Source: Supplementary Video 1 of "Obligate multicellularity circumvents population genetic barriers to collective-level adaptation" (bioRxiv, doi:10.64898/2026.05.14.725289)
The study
The authors engineer one strain of budding yeast (Saccharomyces cerevisiae) whose growth form can be controlled from outside, and use it to compare how different life cycles evolve under daily selection on size. Snowflake yeast are clonal clusters that form when daughter cells fail to separate after division. Here ACE2, a transcription factor that drives expression of cell-separation enzymes, is placed under an artificial promoter activated by β-estradiol.

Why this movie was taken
It is part of the basic description of the engineered strain. Cells were grown without β-estradiol, allowed to settle, and the bottom fraction was moved to YPD medium with β-estradiol; a 0.5 µL droplet was then filmed in a sealed chamber slide. Single panel, grey image, apparently transmitted light; no fluorescent marker is mentioned. Images were acquired every 15 min; the file has 53 frames. No clock or scale bar is visible in the two frames checked, and the delay between adding β-estradiol and the first frame is not given.

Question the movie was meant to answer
How do clusters and their cells grow, and how are cells arranged, over time after β-estradiol is added?

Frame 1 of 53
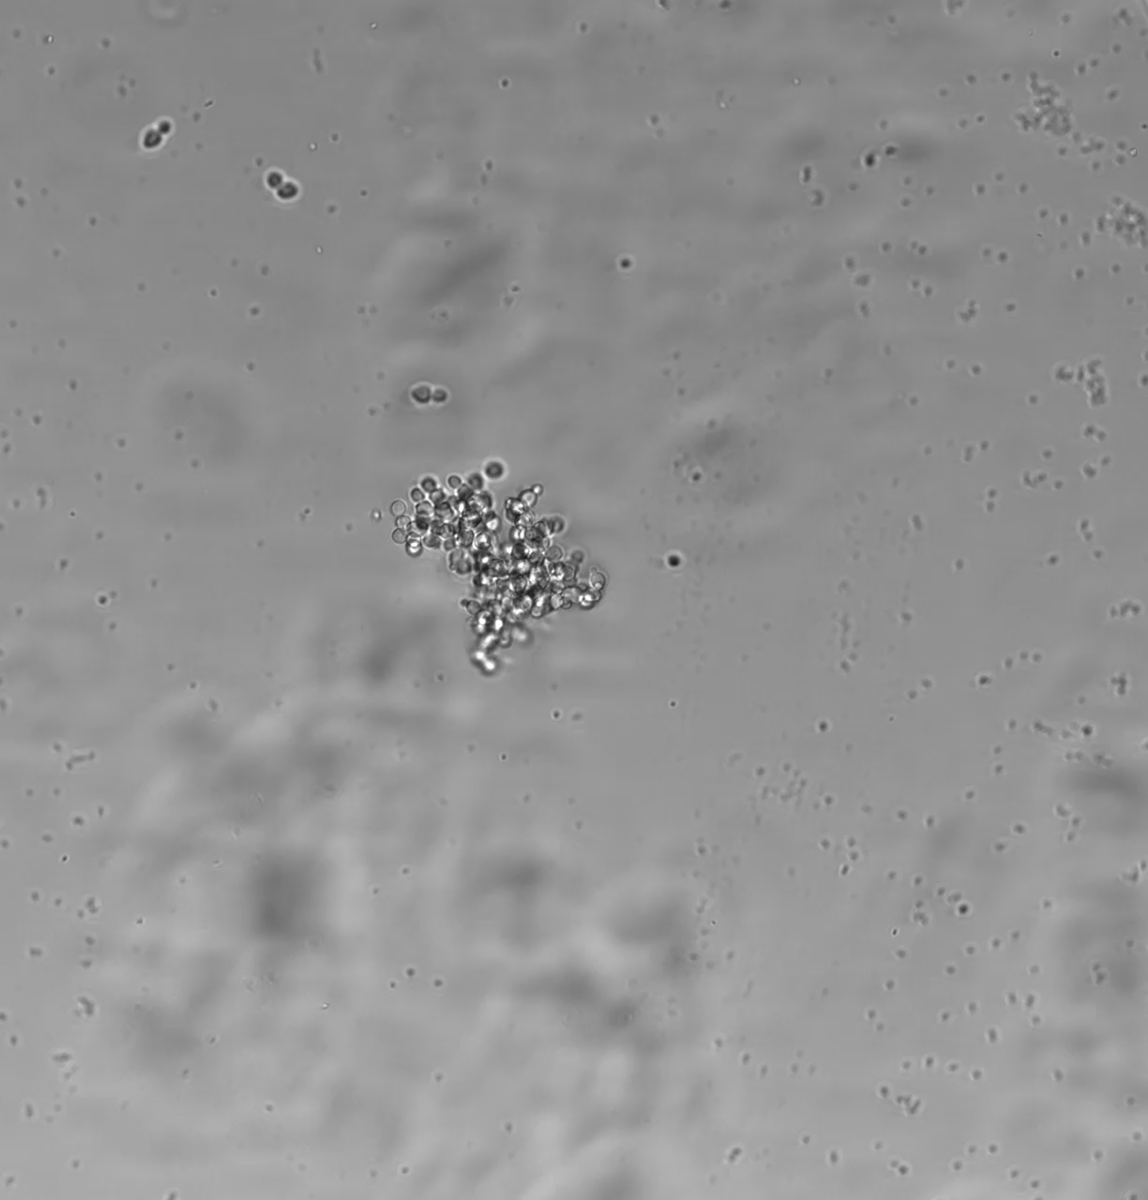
Budding yeast divide by growing a daughter as a bud, and mother and daughter then stay joined by a chitin-rich septum until enzymes digest it. In normal yeast, Ace2 acts mainly in the daughter nucleus at the end of mitosis, switching on chitinase and glucanases that cut this wall from the daughter's side. Without Ace2, each division leaves a permanent link, so one lineage builds a branched, clonal snowflake. Here β-estradiol should restore ACE2 expression. The movie can therefore test whether newly born cells come free, and whether links made before induction are also cut or persist as a legacy of earlier growth.

The system still carries its multicellular history: one cluster, with on the order of a hundred cells visible, holds together as irregular lobes of rounded cells, with short chains projecting at its edge and gaps between branches. Three separate cell pairs, each a larger cell with a smaller partner, lie nearby; they are probably budding cells or small fragments, and one frame cannot say whether Ace2 released them. The much smaller scattered specks are probably not yeast. Because the time since β-estradiol addition is unknown, this intact cluster is only a starting point, not proof that induction has yet to begin.

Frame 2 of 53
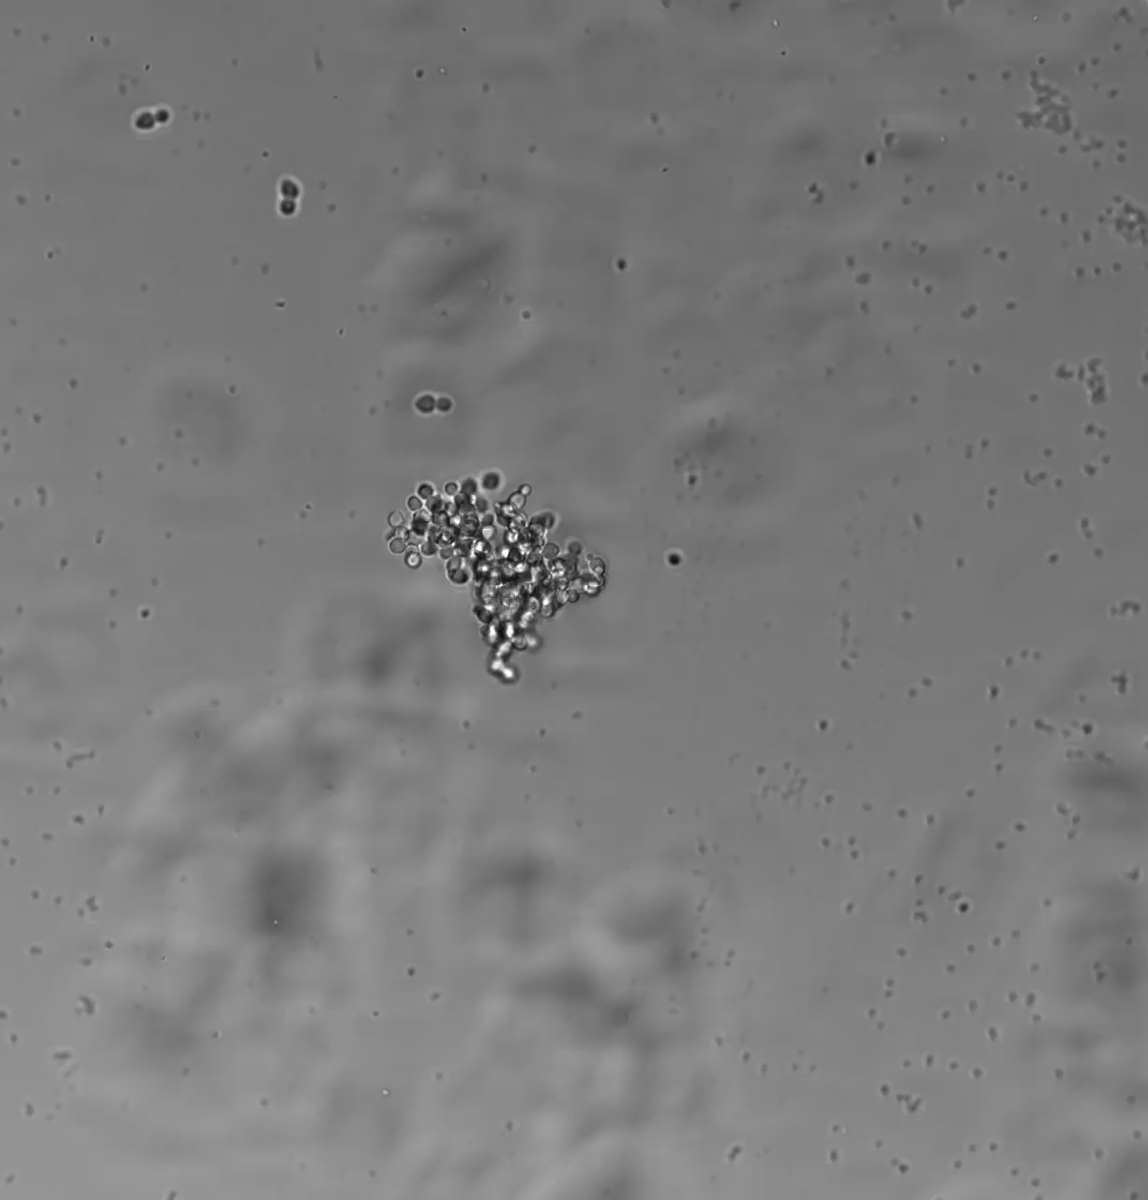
Cell-cell bonds hold through this interval, and neither release nor clear growth is visible. The cluster keeps its lobes and projecting chains; its lower chain has swung slightly along with its neighbours, as expected if walls still link the cells while the whole body settles or tilts. That tilt also changes which cells are in focus, so the altered look of the crowded core is not evidence of division.

The separate pairs are informative: two have turned markedly, yet each large cell and its smaller partner moved as a unit. This supports a real physical connection, either a bud still sharing cytoplasm with its mother or a finished daughter held by an uncut septum.

Fifteen minutes is only a fraction of the roughly 90-minute cell cycle typical of yeast in rich medium. Ace2 must also be made and then act at mitotic exit, so intact links now do not show that induction has failed.

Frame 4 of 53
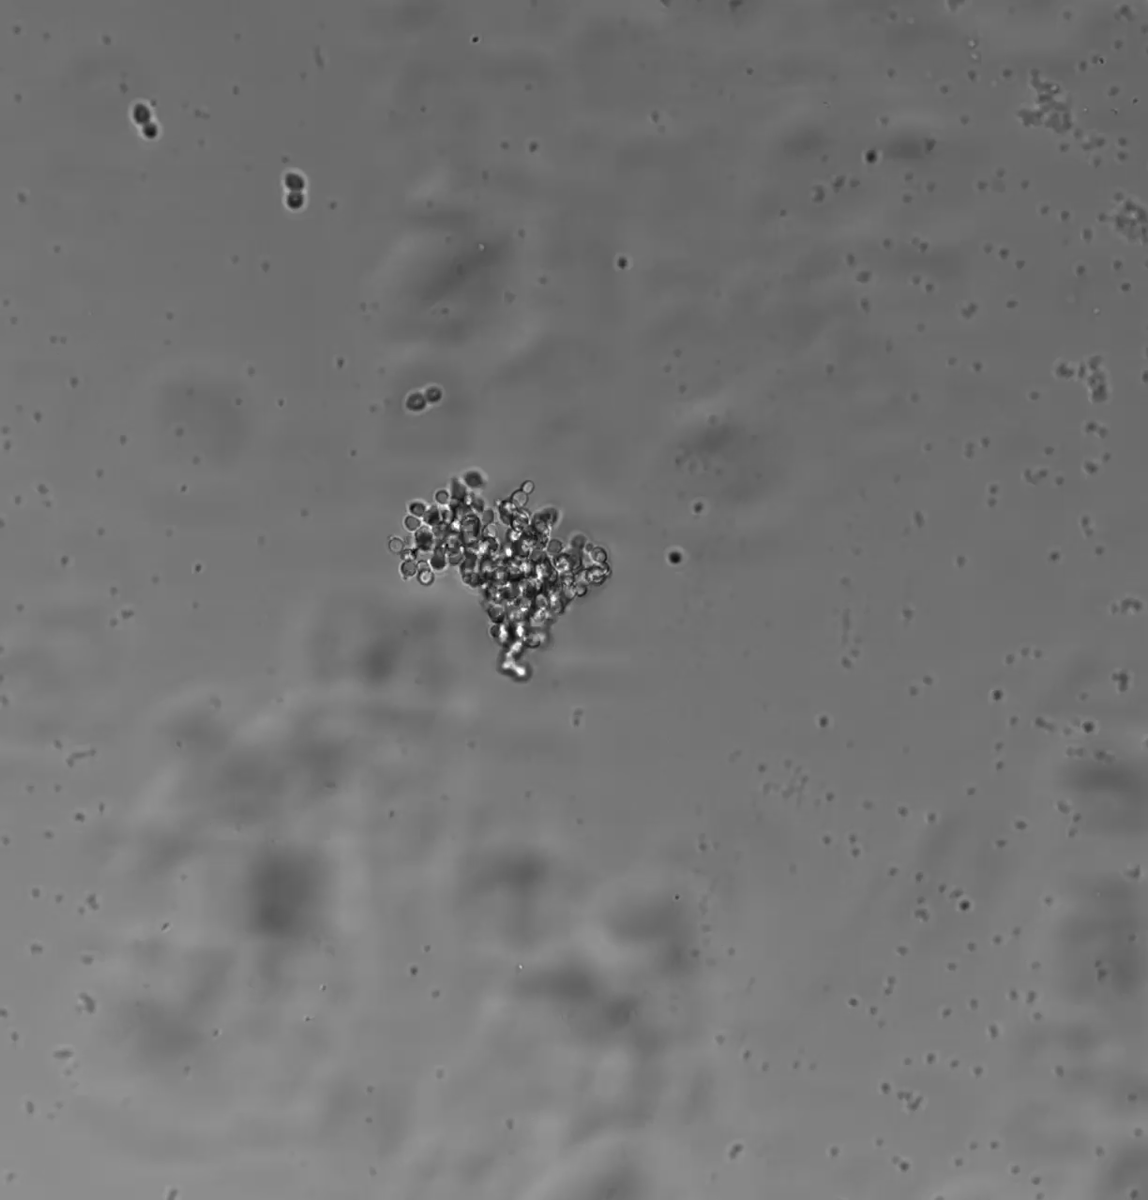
The cluster is still mechanically one body 30 minutes later, so the links that matter for its integrity have not been cut. Its lobes and lower chain swing in the same rotational sense, which fits force passing through joined walls. The lobe nearest the pairs swings further than the rest while its edge cells keep their neighbours. It is probably flexing about a narrow branch or tilting out of the focal plane; a partly weakened junction is possible, but nothing has detached to support that.

The three free pairs also stay joined as they turn. In the pair second-farthest from the cluster, the smaller cell now looks nearly as large as its partner, hinting at bud growth, but the pair's tilt changes from frame to frame, so this needs confirming. If the smaller cell is a growing bud, it would not yet be a target for Ace2-driven separation, which follows cytokinesis. Neither new buds nor division can be established in the crowded cluster.

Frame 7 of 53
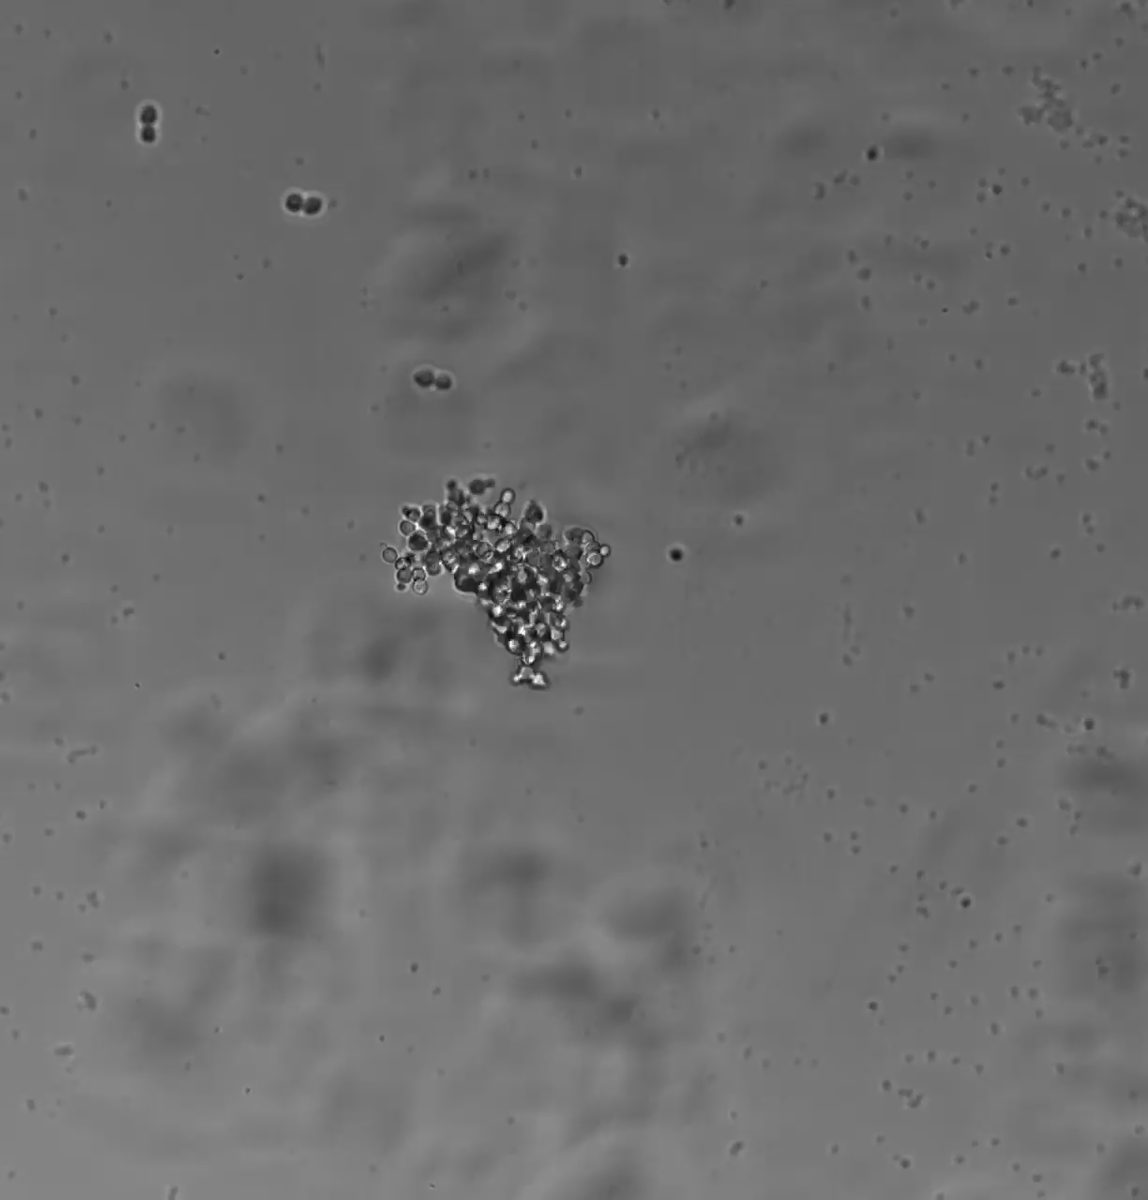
Cells at the cluster's edge are now budding, so the lineage is growing while most of its existing links still hold. On the lobe nearest the pairs, a small bump on an outer cell persists through the interval, and a dark cell at that lobe's upper edge gains a bud that becomes distinct by the end. A small round cell now also stands out at the tip of the opposite lobe, but tilt may have brought it into view.

In the pair second-farthest from the cluster, the partners stay nearly equal through a large turn. This strengthens the earlier hint that the smaller one was a growing bud, though it does not show whether cytokinesis is complete. All three pairs remain joined.

The dark budding cell is the first candidate for a loose one: over the last 15 minutes its bud swings from one side to the other while its neighbours on the lobe hold their places. It may be free or hinged on a hidden link, and since it has stood at this edge with the dark, rounded look of the free pairs from the start, it may never have been released here. Young buds still share cytoplasm with their mothers, so they cannot yet test Ace2. The older links elsewhere have persisted, which is expected if Ace2-driven enzymes mainly cut septa as new divisions finish, but could also mean Ace2 activity is still low.

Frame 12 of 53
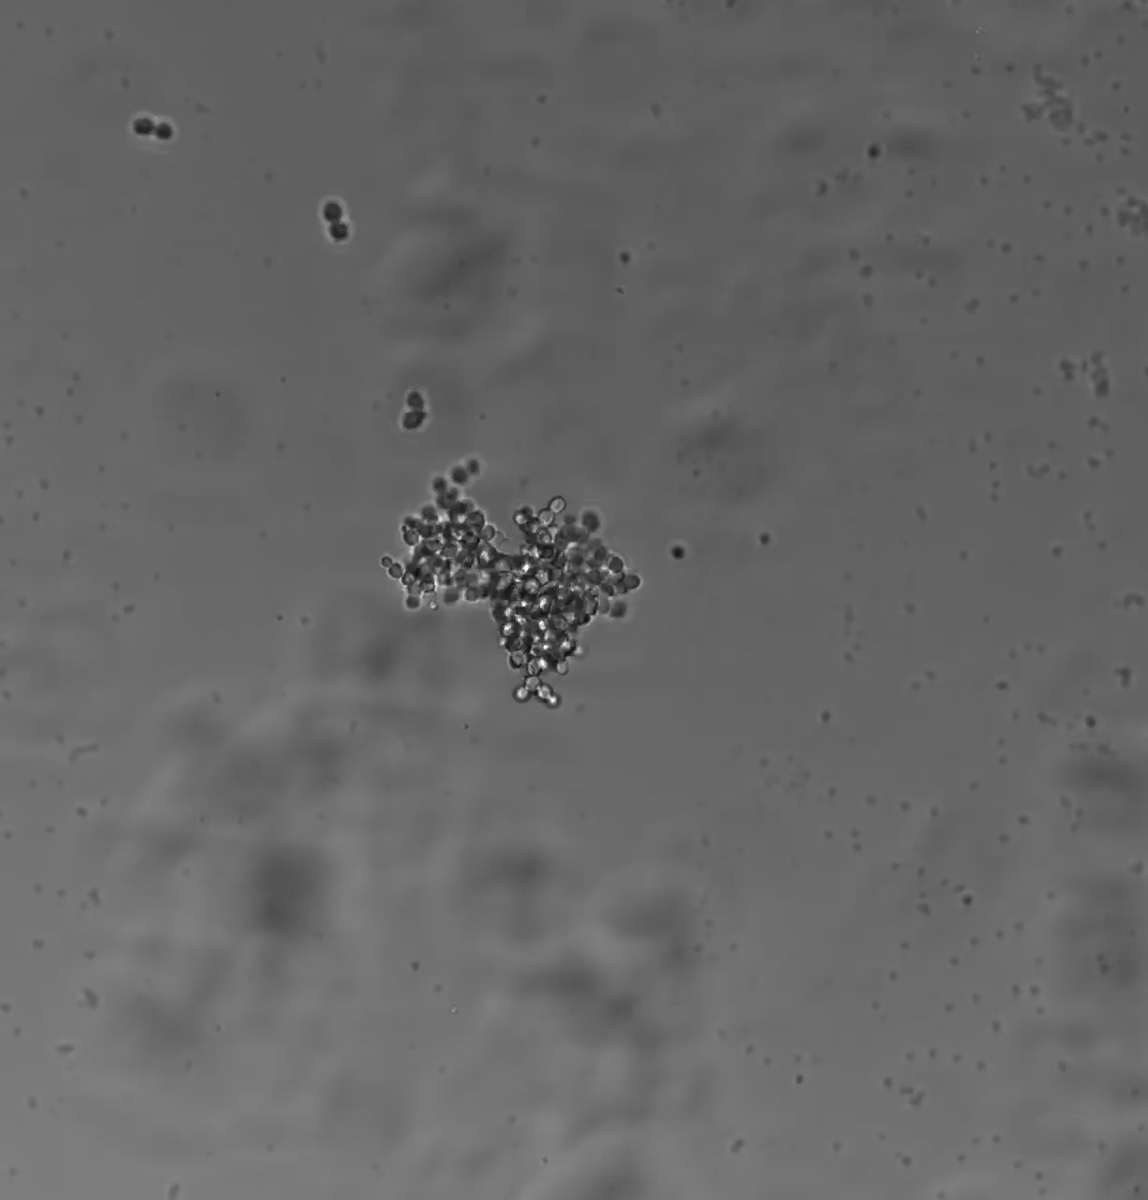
The cluster is loosening into separate branches while its core stays joined. Over these 75 minutes a cleft opens between the lobe nearest the pairs and the main body, most clearly late in the interval, leaving a narrower bridge. Budding and cell swelling probably push crowded branches apart, and cut or broken links would also let them splay; tilting could explain part of it. The far edge has spread outward, and the lower chain now ends in a more open fork with an extra small cell, which fits continued budding.

Release now looks likely at the outer edge of the lobe nearest the pairs. The dark budded cell keeps turning, its bud pointing a new way in almost every frame, and a second two-celled unit appears beside it across a clear gap before resting against the lobe. Both stay close, so out-of-focus links remain possible. Each keeps its own two cells, so any link that failed joined a budding cell to the cluster, not that cell to its bud.

The three free pairs remain two-celled. The nearest has an irregular larger cell, perhaps with a new bud. Their persistence shows that any Ace2 activity has not yet visibly separated them.

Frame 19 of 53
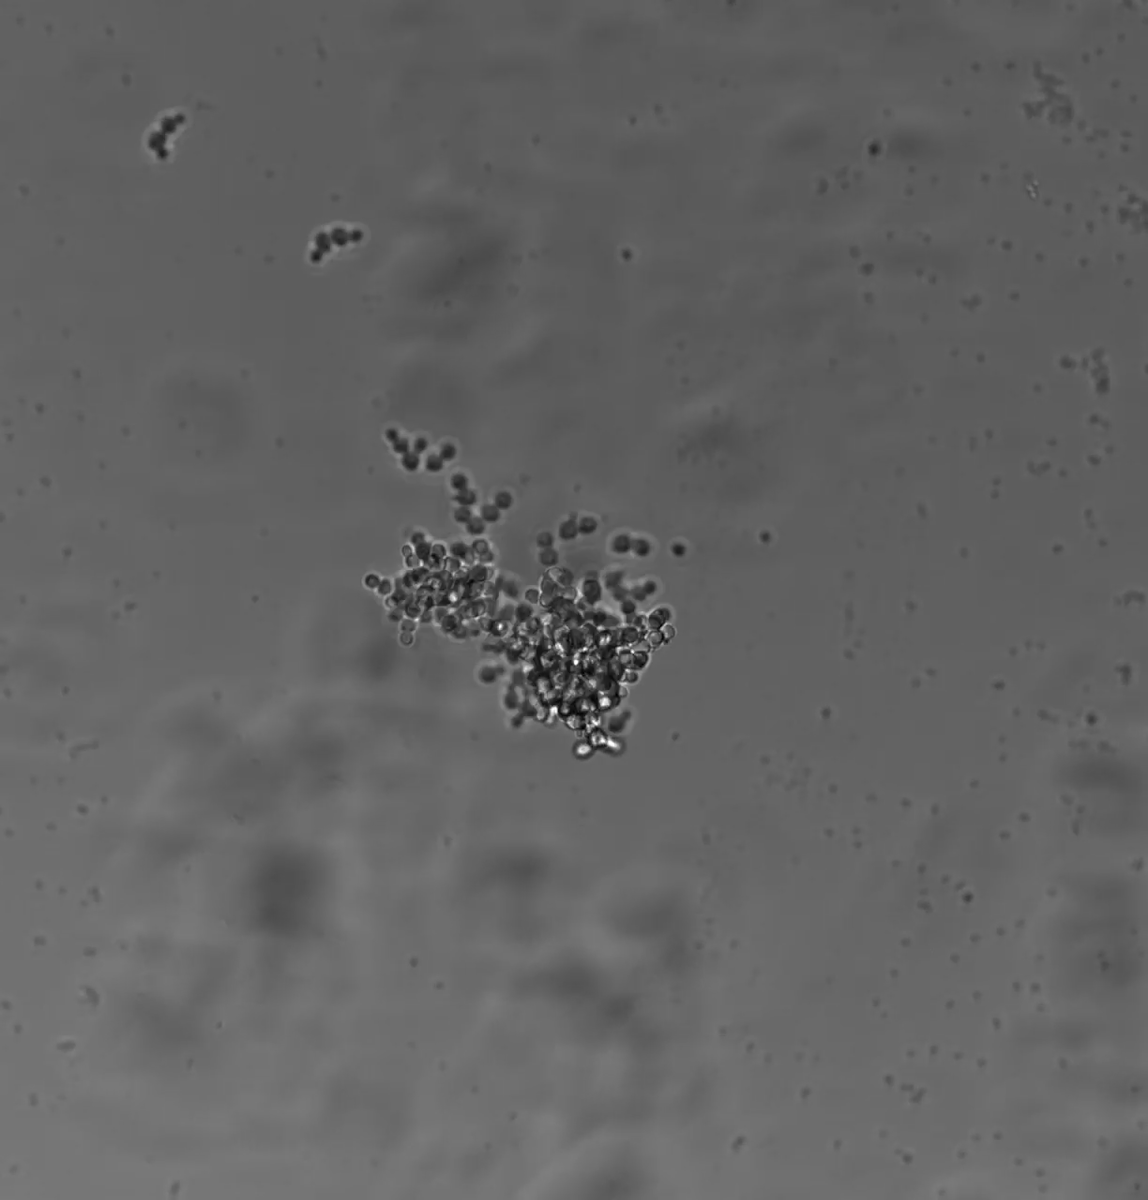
Small multicellular groups now appear to be leaving the cluster, while cells throughout continue to bud. Along the upper margin of the main body, two-celled units emerge one after another and come to lie across visible gaps from it. They share the dark, rounded look of the free pairs, so they have probably dropped to the same focal plane, although out-of-focus links could still tether some. The loose budded cell noted earlier, its bud now about as large as itself, moves away from the units beside its lobe and comes to rest against the nearest free chain. This is the clearest departure so far, and its own two cells stay together.

All three free pairs have become chains of four, with a bud appearing on both partners about 3 h into filming. The original links therefore survive another round of budding, and the newest buds may not yet have reached separation. Ace2-driven septum cutting at selected junctions could explain shedding in groups rather than single cells, but crowding can also fracture old links, as happens in snowflake clusters that lack Ace2 altogether (PMC4309424). The two main lobes still adjoin through a narrow bridge, so much of the old architecture persists.

